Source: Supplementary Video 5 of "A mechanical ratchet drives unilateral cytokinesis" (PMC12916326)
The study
The authors film the first divisions of living zebrafish (Danio rerio) embryos, whose very large cells sit on yolk and divide using a contractile actin band with open ends rather than a closed ring. They use laser cuts, drugs, obstacles and measurements of cytoplasm mechanics to test what affects the band.

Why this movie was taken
Microtubules may act on the band in more than one way, so the authors wanted a local disturbance that leaves the rest of the cell unaffected. An oil (ferrofluid) droplet, about 1 nl, was injected into the centre of the cytoplasm at the one-cell stage; no magnetic field was applied. The droplet surface nucleates microtubules, and the droplet is visible in both channels. Left panel: microtubules; right panel: actin, both in grey, the same embryo seen from the top as a z-projection during the first division. The markers are probably DCX-GFP and utrophin-mCherry, as in another figure, but this is not stated for this movie. A title card opens the movie. Printed clock 0 to 24 min; frame interval not stated. Scale bar 50 µm.

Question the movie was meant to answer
How do the actin band and the microtubules look and behave over time in a cell with an obstacle at its centre?

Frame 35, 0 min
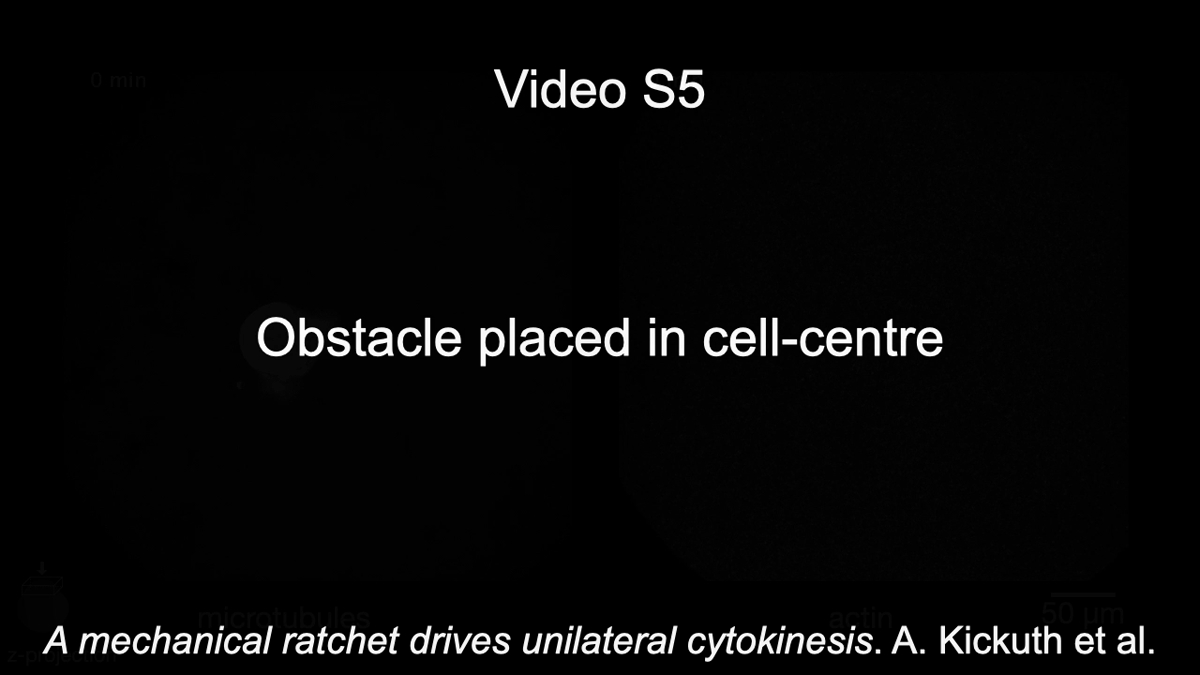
The one-cell zebrafish embryo is a cytoplasmic disc several hundred micrometres wide sitting on yolk. In normal embryos, the spindle separates the chromosomes at mitosis, and then large microtubule asters grow out from the two poles through the cytoplasm. Where they meet, signals to the cortex activate RhoA, and actin and myosin II gather into a contractile band above the midplane. Because yolk blocks closure from below, the band is an arc with free ends that spreads outward while it cuts downward. Without a closed loop to pull against, its ends must be held some other way, probably by the cortex and the surrounding cytoplasm, which asters are thought to stiffen.

The oil droplet tests this locally. It takes up space where the asters would meet and the furrow would start, and its surface nucleates extra microtubules, so it may disturb both signalling and mechanics there while the rest of the cell stays normal.

The title card still covers the embryo at 0 min. Beneath it, a faint central patch in the microtubule channel is probably the droplet with its microtubules. No actin band can be made out, but the image is too dim to rule one out or to stage the cell cycle.

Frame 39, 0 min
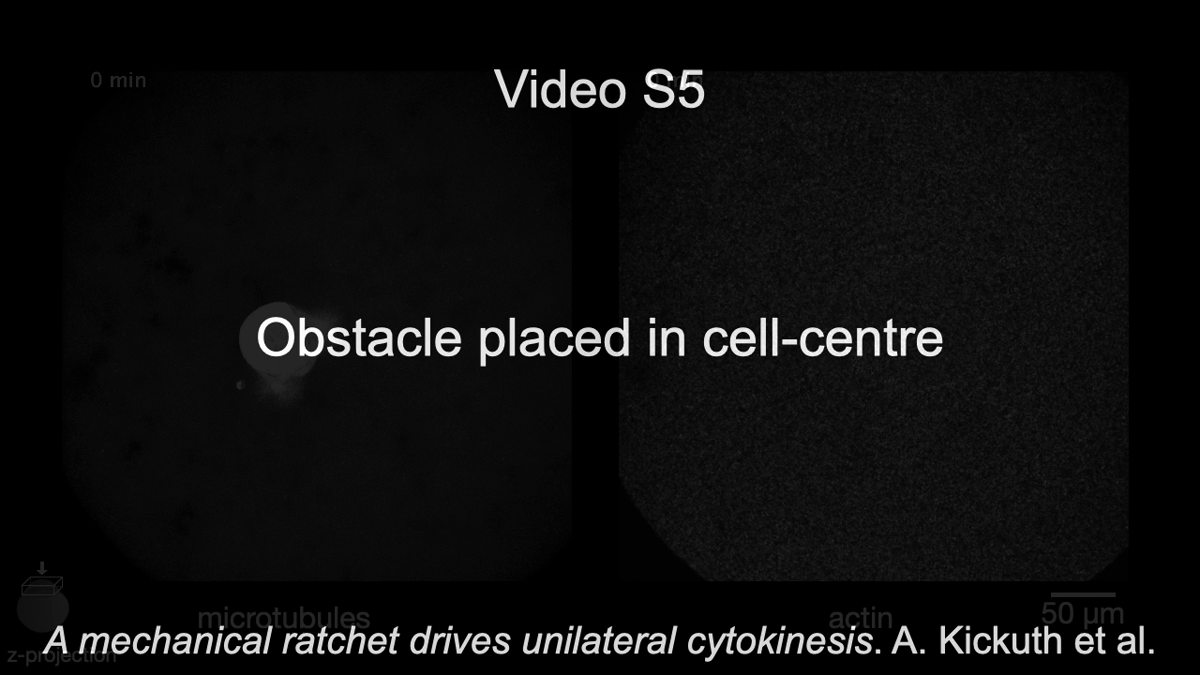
The cell has not moved on: the clock still reads 0 min, and the gradual brightening is the title fading out, not microtubules or actin assembling. The starting state is now clearer. The droplet is a round body about 60 µm across, smaller than the roughly 120 µm expected for a 1 nl sphere, so the injected volume was probably lower or only part of the droplet is in view.

Microtubule signal is concentrated in hazy patches against two sides of the droplet, not in an even shell. These could be microtubules nucleated at its surface, or the cell's own spindle or young asters pushed aside by it; the overlying text prevents a choice. Elsewhere the microtubule signal is weak and even, with no large asters spanning the cytoplasm. Actin is also even, with no band visible, which fits a cell that has not yet begun to build its furrow, though the image is still dim.

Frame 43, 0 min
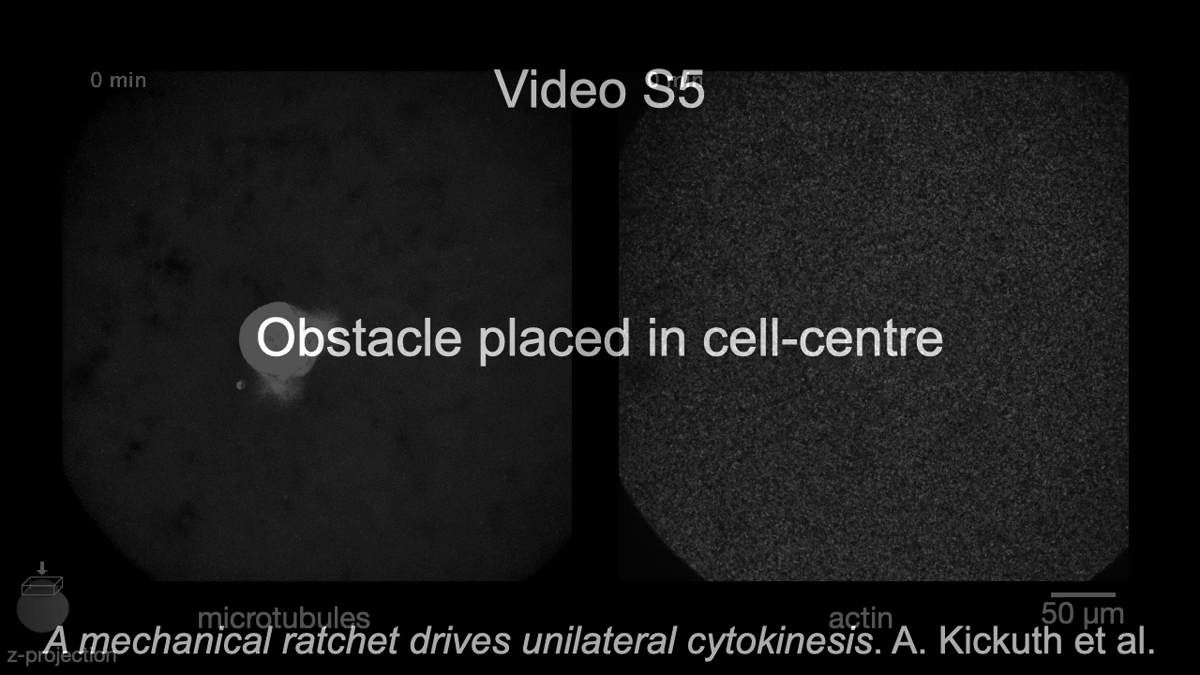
The cell is still at its starting point: the clock has not left 0 min, and both channels brighten together only because the title is fading. The clearer view supports a cell that has not yet begun its furrow, since actin is evenly grainy, with no band, although much of that grain is probably detector noise. The droplet itself does not stand out in actin yet.

The microtubule patches keep their places, one below the droplet and one on its flank, roughly a quarter-turn apart rather than on opposite sides. That suits either local nucleation at the oil surface or a spindle displaced to one side and partly hidden by the text. Small dark spots in the surrounding cytoplasm are probably yolk granules or vesicles that exclude the microtubule marker. The cell's margin is not evident in this roughly 400 µm field, so the ends of a spreading band could later pass out of view.

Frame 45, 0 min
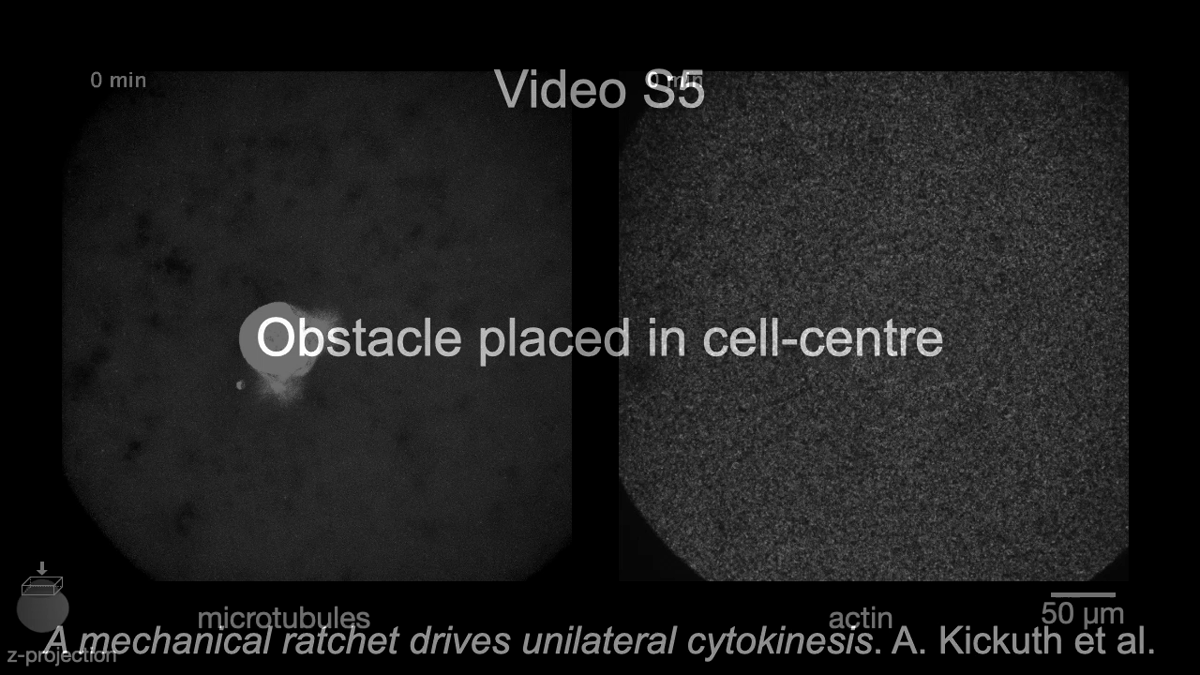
The cell has not visibly changed. The clock still reads 0 min, and the uniform gain in brightness is the title fading, so it says nothing about microtubule growth or actin recruitment. The cortex still shows no contractile band. A faint dark streak in actin, beside the droplet's lower flank, keeps its place across both frames. It could be a shallow surface crease or just a pattern in the noise, and it is not evidence of a furrow.

The microtubule patches also stay at the same two sides of the droplet. A much smaller round body next to it is probably a satellite oil droplet from the injection, and it has no obvious microtubule haze around it. If it is oil, contact with oil may not be enough to gather visible microtubules, which slightly favours the cell's own spindle or asters as a contributor to the patches. Its small surface might simply nucleate too few to see.

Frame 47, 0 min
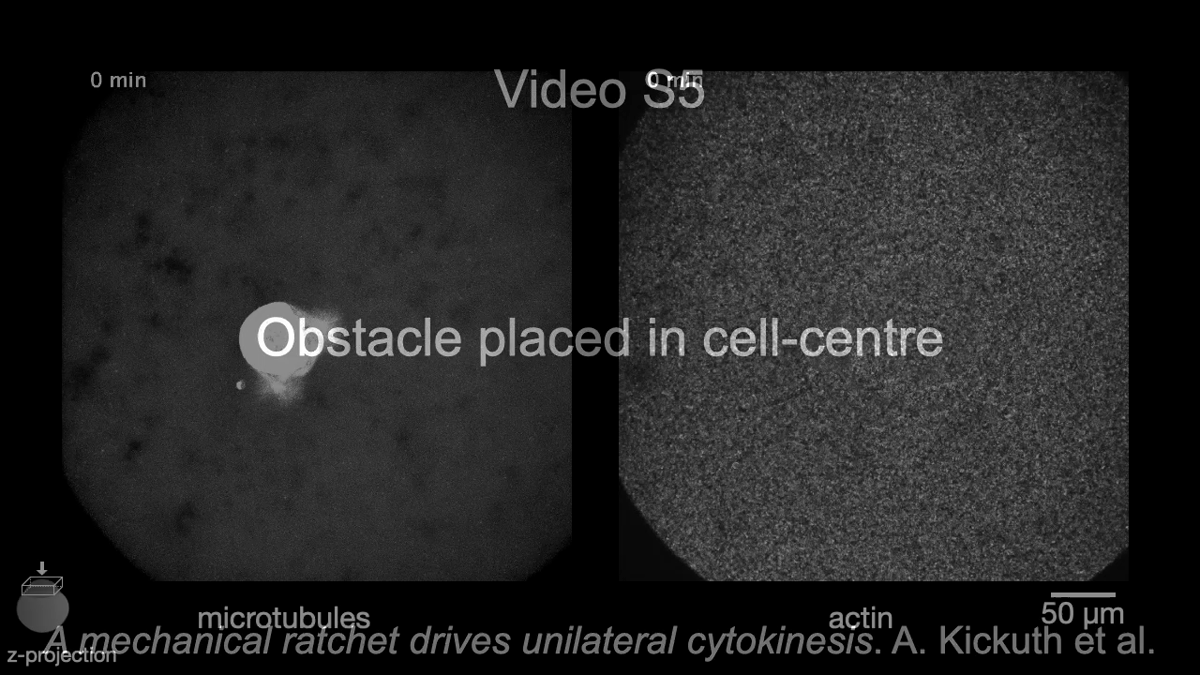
The cell shows no biological change. The clock still reads 0 min, and even the fine grain of the actin image repeats, so this is almost certainly the same exposure, brightened as the title fades. The cortex has no contractile band, and the microtubules remain gathered at the same two sides of the droplet with no large asters beyond it.

That repetition calls for one correction. I treated the steady positions of the microtubule patches and the dark actin streak as weak evidence, but a held image cannot show that a structure is stable. The streak runs close to where the small satellite droplet lies in the microtubule channel, so it could be a local crease left by the injection, though this is only a guess. Whether the patches are droplet-nucleated microtubules or the cell's own spindle or asters can be tested only once time advances: growing asters should expand through the cytoplasm, whereas a surface-bound array should stay with the oil.

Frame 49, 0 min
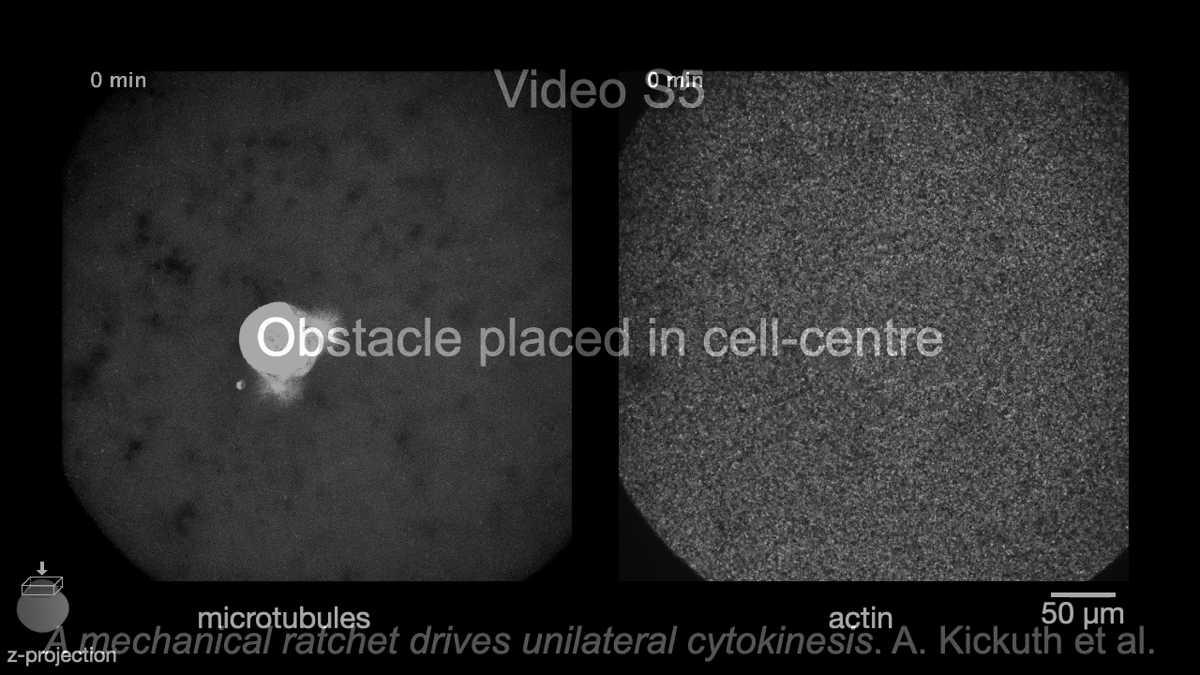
The cell has not visibly changed: the clock still reads 0 min, the actin grain repeats, and the slight brightening is the title fading over a held image. The cortex therefore shows the same starting state, with no contractile band and no visible actin build-up around the droplet.

The clearer view does help separate oil from microtubules. The droplet's disc is nearly uniform, so most of its brightness probably comes from the oil itself or from light it scatters, and only the ragged haze outside its edge is good evidence of microtubules. That haze is still confined to two flanks and extends only a few tens of micrometres, far short of asters that would span this cell. Whether it is nucleated by the oil or belongs to a displaced spindle or young asters remains open until the clock advances.

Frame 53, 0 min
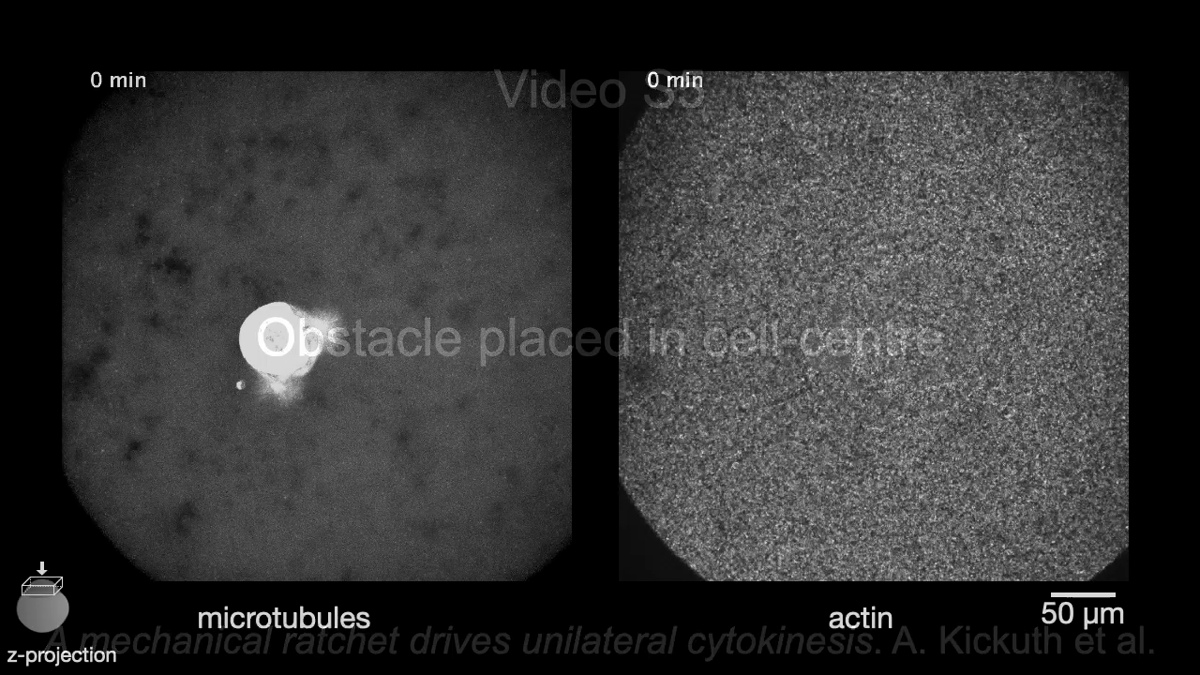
The cell is still at its starting state. The clock reads 0 min, the same actin grain repeats, and the brightening is the last of the title fading, so neither microtubule growth nor actin recruitment can be read from it. With the title nearly gone, the absence of a contractile band in this part of the cortex is more convincing, although a weak early accumulation could still be lost in the noise.

The actin grain looks slightly smoother roughly where the droplet lies. This may be the droplet's faint imprint in that channel, which would soften my earlier remark that it does not show there, but the remaining lettering overlaps it. There is no bright actin rim around the oil, so the obstacle has not visibly gathered its own actin shell. The microtubule haze remains short and confined to two flanks, and its origin is still unresolved.

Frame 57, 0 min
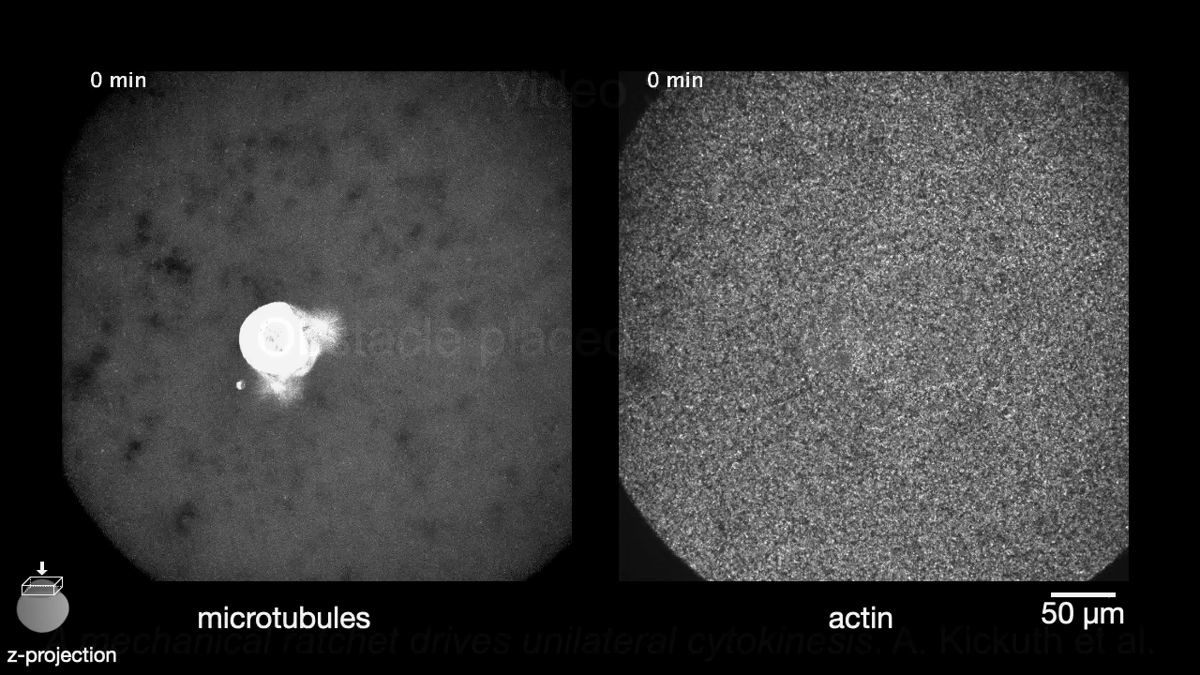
The cell has not visibly changed. The clock still reads 0 min, the same actin grain repeats, and the last brightening is the title disappearing, so this interval says nothing about microtubule growth or actin recruitment.

With the lettering almost gone, the starting state is firmer. A small smooth patch remains in the actin channel inside the droplet's footprint, so it was not made by the text and is probably a faint imprint of the oil. No actin rim surrounds it, and no contractile band crosses the cortex above the oil or beside it. The dark actin streak ends close to the satellite droplet's position, which fits a local surface crease from the injection, though this is still a guess.

The microtubules form two short, ragged tufts on the droplet's flanks rather than a complete shell. Either uneven nucleation by the oil or a displaced spindle or young asters could produce this.

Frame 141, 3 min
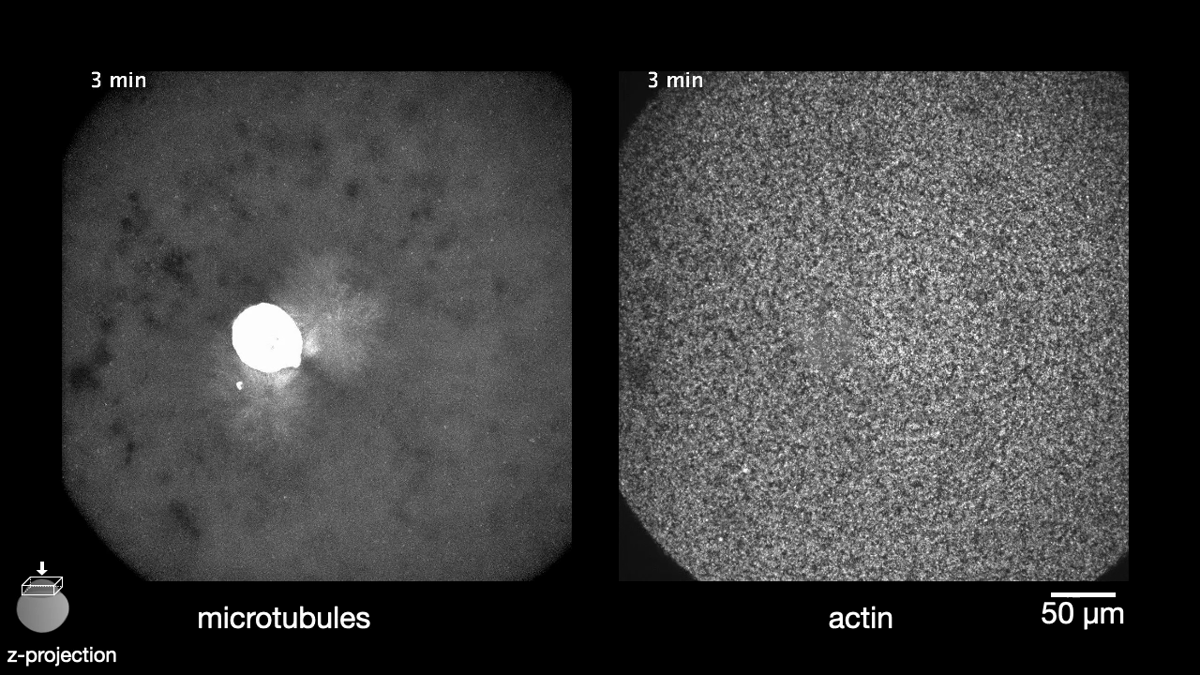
The cell is now leaving mitosis: two microtubule asters are growing out from the droplet's flanks. Each short tuft has opened into a broad radial array, its edge advancing roughly 30 to 45 µm in about 3 minutes, or 10 to 15 µm per minute. As they spread, the arrays become paler, probably because their microtubules are spaced farther apart and the dense spindle-pole arrays are loosening.

This favours the cell's own asters over an oil-bound array, settling most of my earlier doubt, although oil-nucleated microtubules may contribute. The spindle was probably displaced to one side of the oil, and the small bright patch left between the asters, against the droplet, may be its remnant. A darker wedge there suggests an early boundary between them; the furrow would be expected along that line and its extension across the droplet.

The droplet shifts about 8 µm away from the asters, perhaps pushed by them or carried by flow. The actin shows no band yet, and the dark streak is no longer convincing.

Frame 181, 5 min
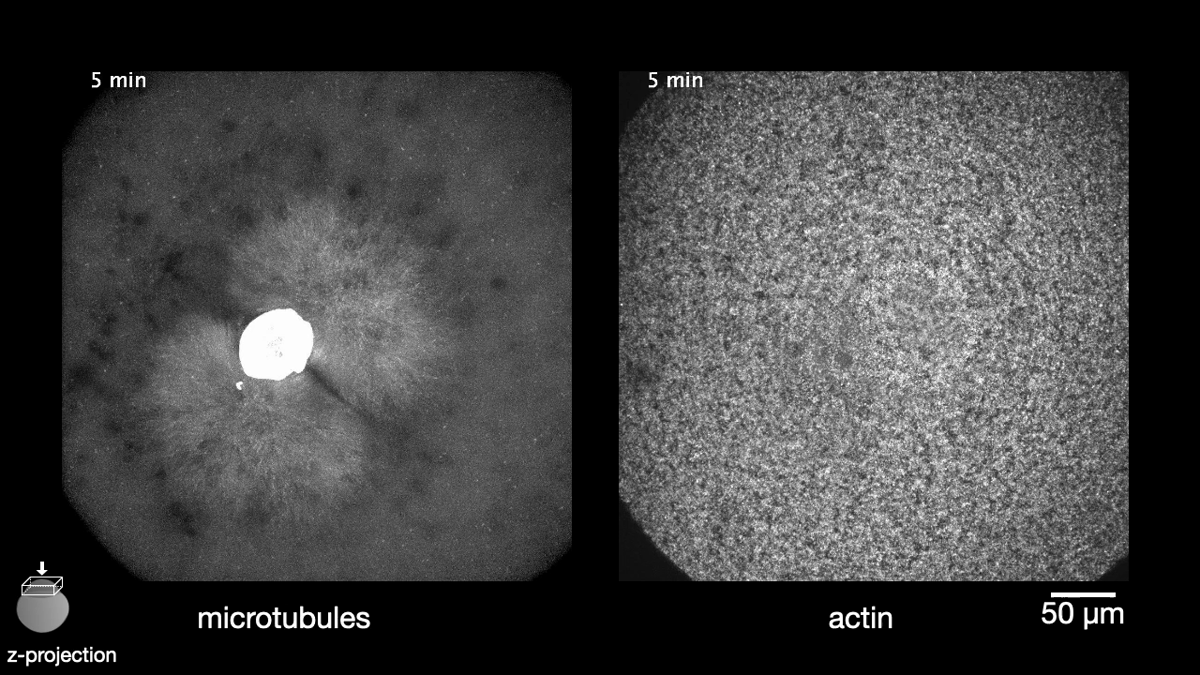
The two asters are now expanding fast and meeting, which sets the probable division plane. Each has roughly doubled in reach, with its fringe advancing about 40 to 60 µm in some 2 minutes, faster than before. The dense patches beside the droplet fade as this happens, which fits spindle remnants dispersing.

Where the asters face each other, the earlier wedge has become a narrow microtubule-poor seam reaching about 50 µm from the oil. In other large eggs, such zones form when antiparallel microtubules meet and factors including PRC1, Kif4A and Aurora B stop them interpenetrating; something similar is probable here. A second, wider gap has appeared on the droplet's far side as the asters grow around it. The oil therefore interrupts the seam without preventing the arrays from organizing on either side.

The droplet drifts about 8 µm toward the seam while its small satellite stays put, suggesting local forces from the asters or flow. Actin still shows no band, so microtubule patterning visibly precedes any furrow.

